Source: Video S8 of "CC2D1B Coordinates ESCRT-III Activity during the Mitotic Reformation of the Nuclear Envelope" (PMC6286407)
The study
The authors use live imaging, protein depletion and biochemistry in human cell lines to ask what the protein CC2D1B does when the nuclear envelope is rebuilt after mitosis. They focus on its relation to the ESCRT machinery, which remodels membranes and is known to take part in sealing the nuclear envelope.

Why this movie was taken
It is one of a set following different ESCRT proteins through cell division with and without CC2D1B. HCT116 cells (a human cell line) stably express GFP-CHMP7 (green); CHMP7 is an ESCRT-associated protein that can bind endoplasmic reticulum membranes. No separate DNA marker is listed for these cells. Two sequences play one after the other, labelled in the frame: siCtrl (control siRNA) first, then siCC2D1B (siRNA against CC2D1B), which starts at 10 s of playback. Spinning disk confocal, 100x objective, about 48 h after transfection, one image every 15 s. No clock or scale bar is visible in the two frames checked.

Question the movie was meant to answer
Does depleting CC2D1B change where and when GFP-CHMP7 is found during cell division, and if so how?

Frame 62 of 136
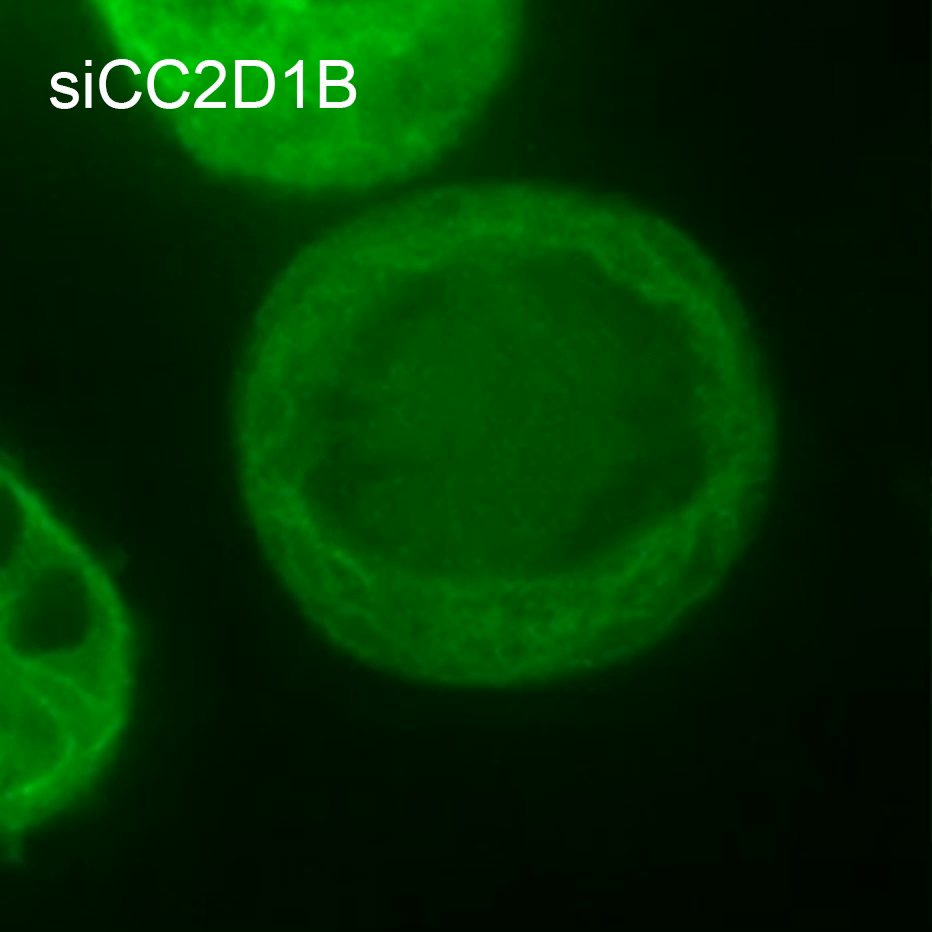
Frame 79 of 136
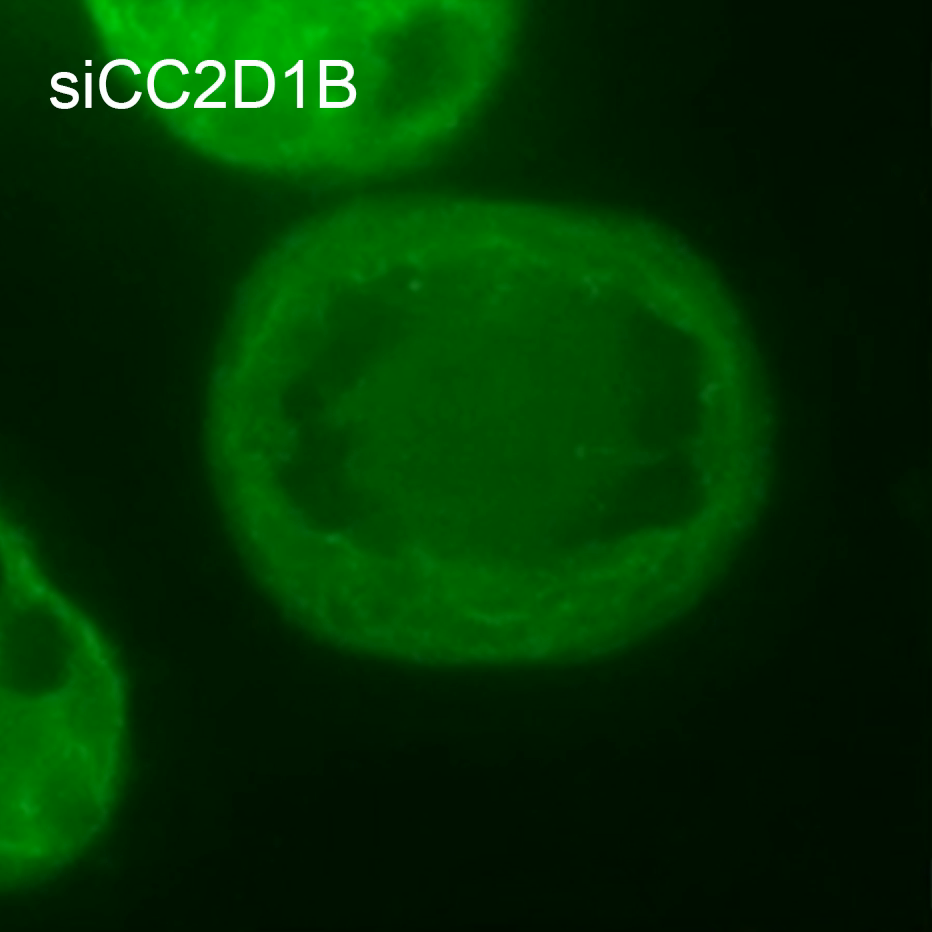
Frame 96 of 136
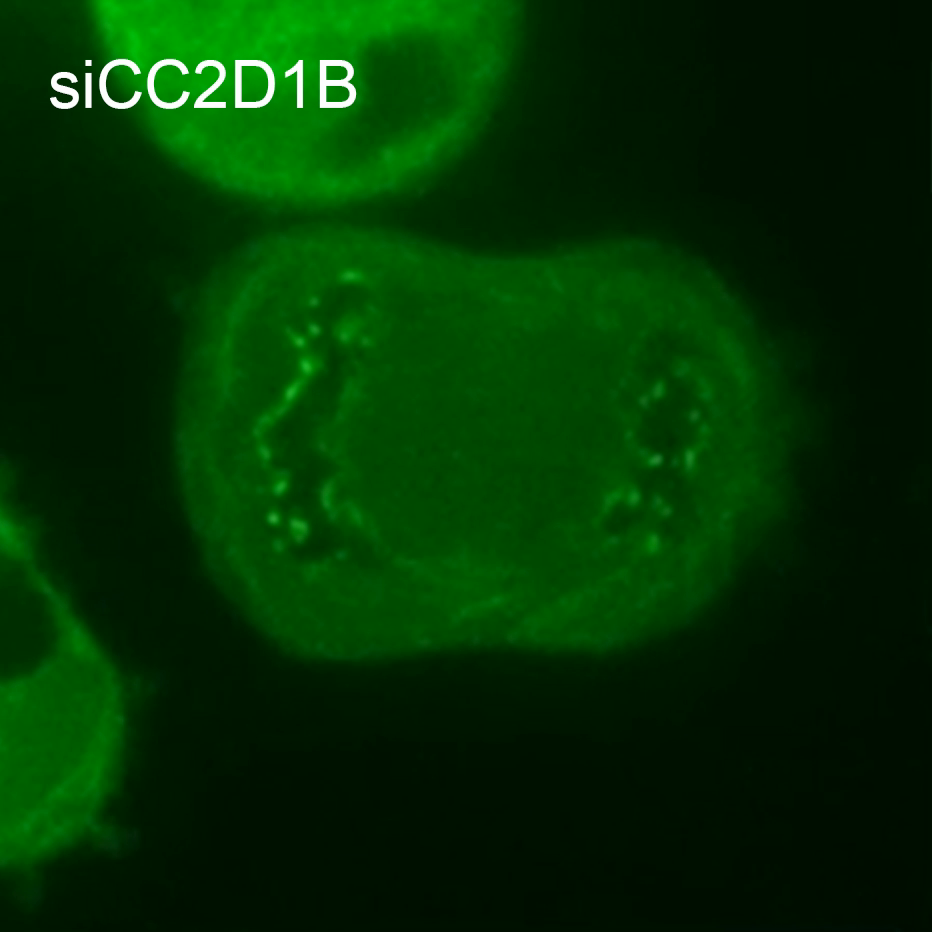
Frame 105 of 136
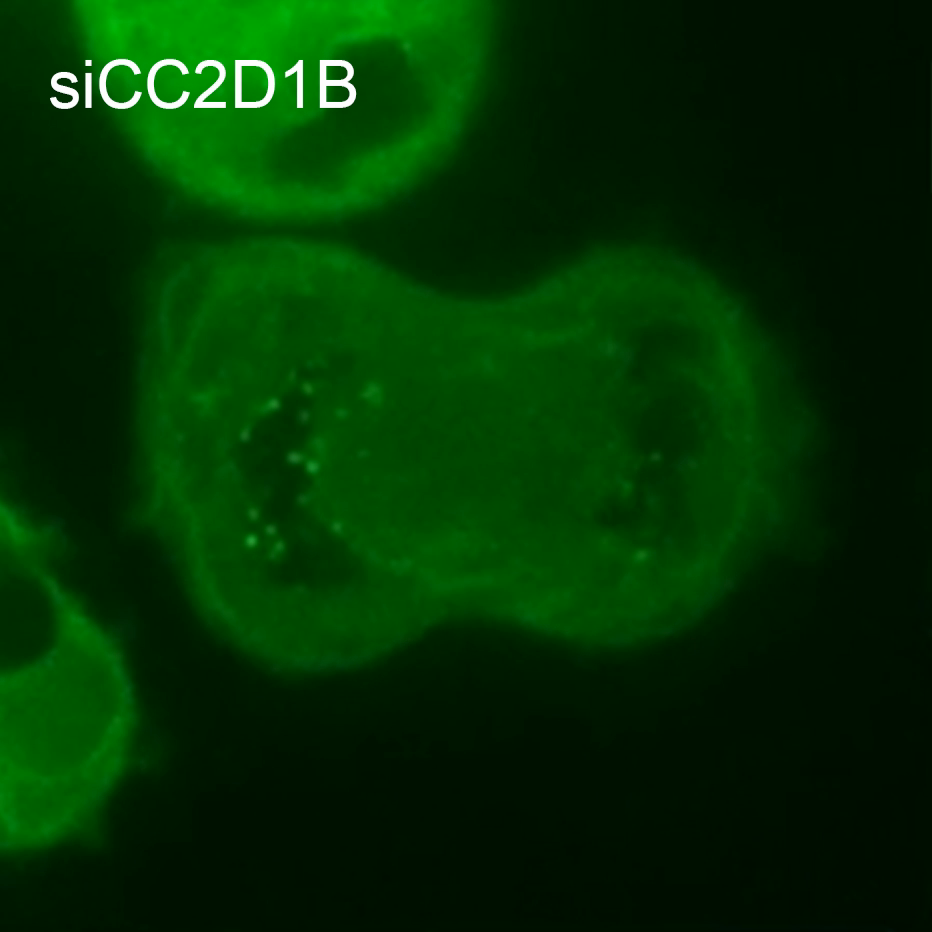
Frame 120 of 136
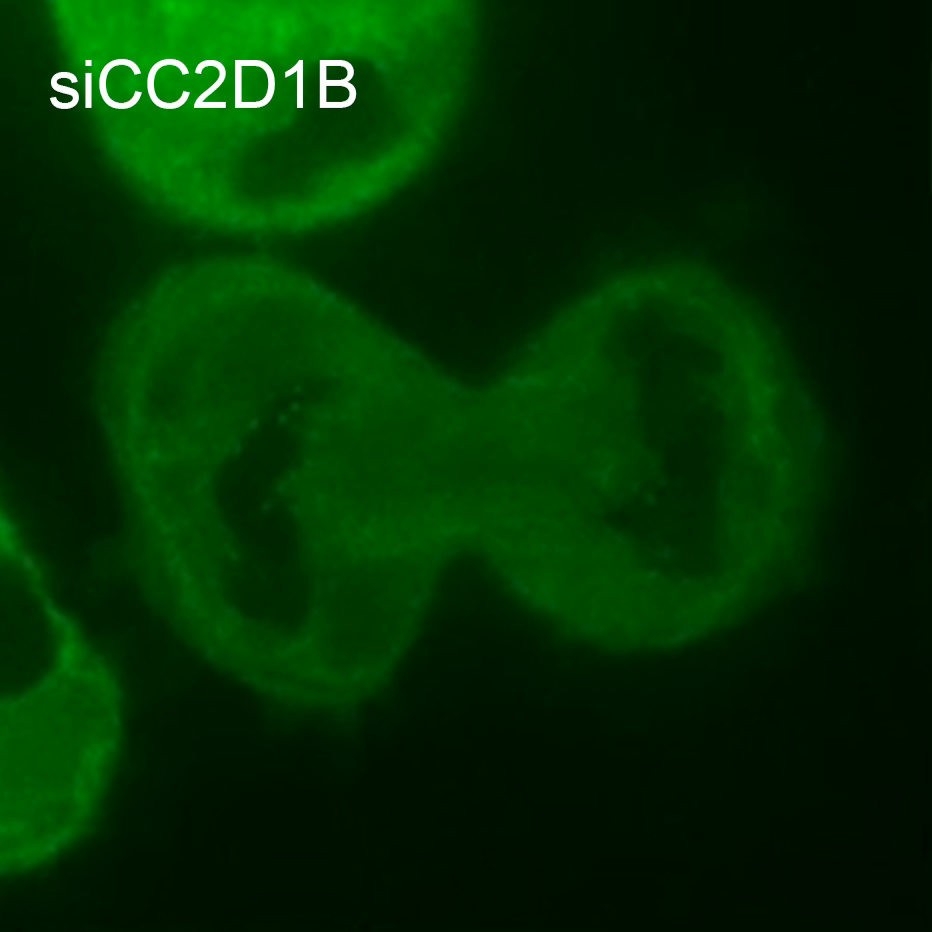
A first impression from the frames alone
CHMP7 may keep normal time after CC2D1B depletion while spindle elongation and cleavage lag. Seen: GFP-CHMP7 foci rise and decline at about the same number of frames from sequence start in both cells (control 18-52, depleted 79-112). In the depleted cell the GFP-excluding masses appear to stay at nearly the same separation while foci build and peak, and the furrow starts late and closes slowly. In the control, the masses are well apart and the furrow deep before foci become abundant. Inference: CHMP7 looks early only against cleavage and spindle length, so the altered process may be late anaphase and cytokinesis, not CHMP7 recruitment. It is also possible that early ESCRT-III assembly itself slows spindle clearance or elongation. The movie cannot choose between these because the two sequences are not aligned to anaphase onset.

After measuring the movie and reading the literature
Late cleavage may exaggerate early CHMP7 timing
In the few colon-cancer cells shown without CC2D1B, the cell pinches in late and slowly, so a membrane-repair protein timed against pinching looks earlier than when timed against chromosome separation, though it probably is still somewhat early.

The decisive test, CHMP7 recruitment aligned to sister separation in many cells, is not in these files. The only movie that runs through anaphase onset (S11) does not show slow furrow closure. What follows concerns a few chosen cells.

CHMP7 gathers in brief foci on chromatin as the nuclear envelope reforms. The paper times this against the start of cleavage and finds it over four minutes early without CC2D1B. The reader asked whether CHMP7 keeps time and cleavage lags.

Seen: from clip start CHMP7 half-peaks at frame 24 in the control and 23 in the depleted cell, while the midzone narrows to 90% at frame 6 versus 22 and to half at 19 versus 50. But the depleted clip opens with chromatin masses closer together and takes nine frames to reach the control's opening distance. Staged there, CHMP7 peaks five frames early and the furrow starts seven late. So CHMP7 is probably not on normal time; both clocks moved.

In four HCT116 pairs (CHMP7, CHMP4B, CHMP2A, Spastin) this staging puts foci earlier in 4 of 4, by 5, 4, 2 and 14 frames, and furrow start later in 3 of 4, by 7, 3, 10 and 0. Staging by separation is fragile: normalised to cell width it fails in two of the four, and HeLa does not show earlier CHMP4B.

Closure from 90% to 70% width takes 7-8 frames in four controls, 9 in a CHMP7-depleted cell and 12-18 in four depleted cells. Against generality, two HeLa pairs close equally fast and the S11 depleted cell shuts no slower than its control: 4 of 7 pairs in all. Cell choice or imaging stress is a live alternative. Slow spindle elongation is not supported: depleted cells lag in S9 and S14 but lead in S10 and S11.

The paper anticipated the main objection: a one-minute longer anaphase-to-furrow gap, judged insufficient. Shorter midzones at CHMP2A recruitment (Fig 4F) and less complete envelopes when CHMP4B arrives (Fig 5E) argue for true prematurity. Spastin is also furrow-aligned (Fig 6B). Fig S4 itself was not available. I found no closure rate or anaphase-aligned ESCRT curve where I read, nor a report of CC2D1B and furrow rate elsewhere; a later CHMP7 paper also uses furrow depth as a clock.

Verdict: late furrow is real here and partly published; normal CHMP7 timing is not supported; slow closure is unpublished as far as found, weakly supported, and its cause untested.

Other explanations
1. CHMP7 on normal time, only cleavage late (first reader). For: half-peak from clip start 24 vs 23 (S8) and 23 vs 23 (S9). Against: clips not stage matched; S10 (26 vs 19) and S14 (31 vs 21) earlier even from clip start; Figs 4F, 5E. About 0.12.
2. ESCRT truly early, furrow lag minor (paper). For: Fig 4D n=7 per arm for CHMP7, S11, Figs 4F and 5E, and Spastin in S14 where all 14 frames are recruitment advance. Against: S8 and S10 furrow lags of 105 and 150 s. About 0.35 for the population.
3. Slow closure is due to cell choice, imaging stress or tilt. For: S11 depleted cell shuts 6 frames after two masses resolve vs 7 in control; HeLa 90-70% time 24 vs 25 frames and 7 vs 7. Against: same direction in 4 of 4 HCT116 15 s pairs. About 0.55 for the closure-rate part.
4. Early ESCRT-III itself slows cleavage. Untested; one siCHMP7 cell closes like control. Below 0.1.
5. Spindle elongation lags. For: S8 plateau; S14 depleted reaches 160 px at frame 37 vs 15; S9 12 vs 5. Against: S10 11 vs 19; S11 177 vs 131 px at 5 min. About 0.1.

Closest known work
Nearest: PMC6286407 (source, opened). Same: later furrow start and earlier ESCRT after CC2D1B depletion, including the argument that the first does not explain the second. Left as new: only the slower furrow closure (4 of 7 pairs) and the per-cell split of the furrow-aligned shift.
PMC8324300 (opened): CDK1 and CHMP7; also uses furrow depth as a proxy for mitotic exit; no CC2D1B furrow effect in the passages returned.
PMC5069351, PMC4697852, PMC7754597 (listings only, not opened): CHMP7 membrane binding; Lgd/CC2D1 in endosomal ESCRT function.
Searches on CC2D1B with furrow rate, mitosis or anaphase gave no closer hit.

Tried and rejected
Half-level furrow width failed where neighbours or daughters touch (S10 control); replaced by edge tracking, whose traces follow visible edges except late in S9 depleted and at the end of the Sec61 clips (the S9 half-width comes from a check: 37 vs 19 frames). Separation normalised to cell width failed in S8 and S9, gave the same S14 result, and in S10 gave 8 frames earlier half-peak. HeLa S13: from clip start CHMP4B half-peak 34 vs 31, but staged by separation the depleted cell is not earlier; the Sec61 pair's clips start at very different separation (187 vs 143 px) and would give the opposite furrow order; frame interval not confirmed. The siCHMP7 foci trace is noise (peak 474 vs 9368), a useful negative control for the foci measure.

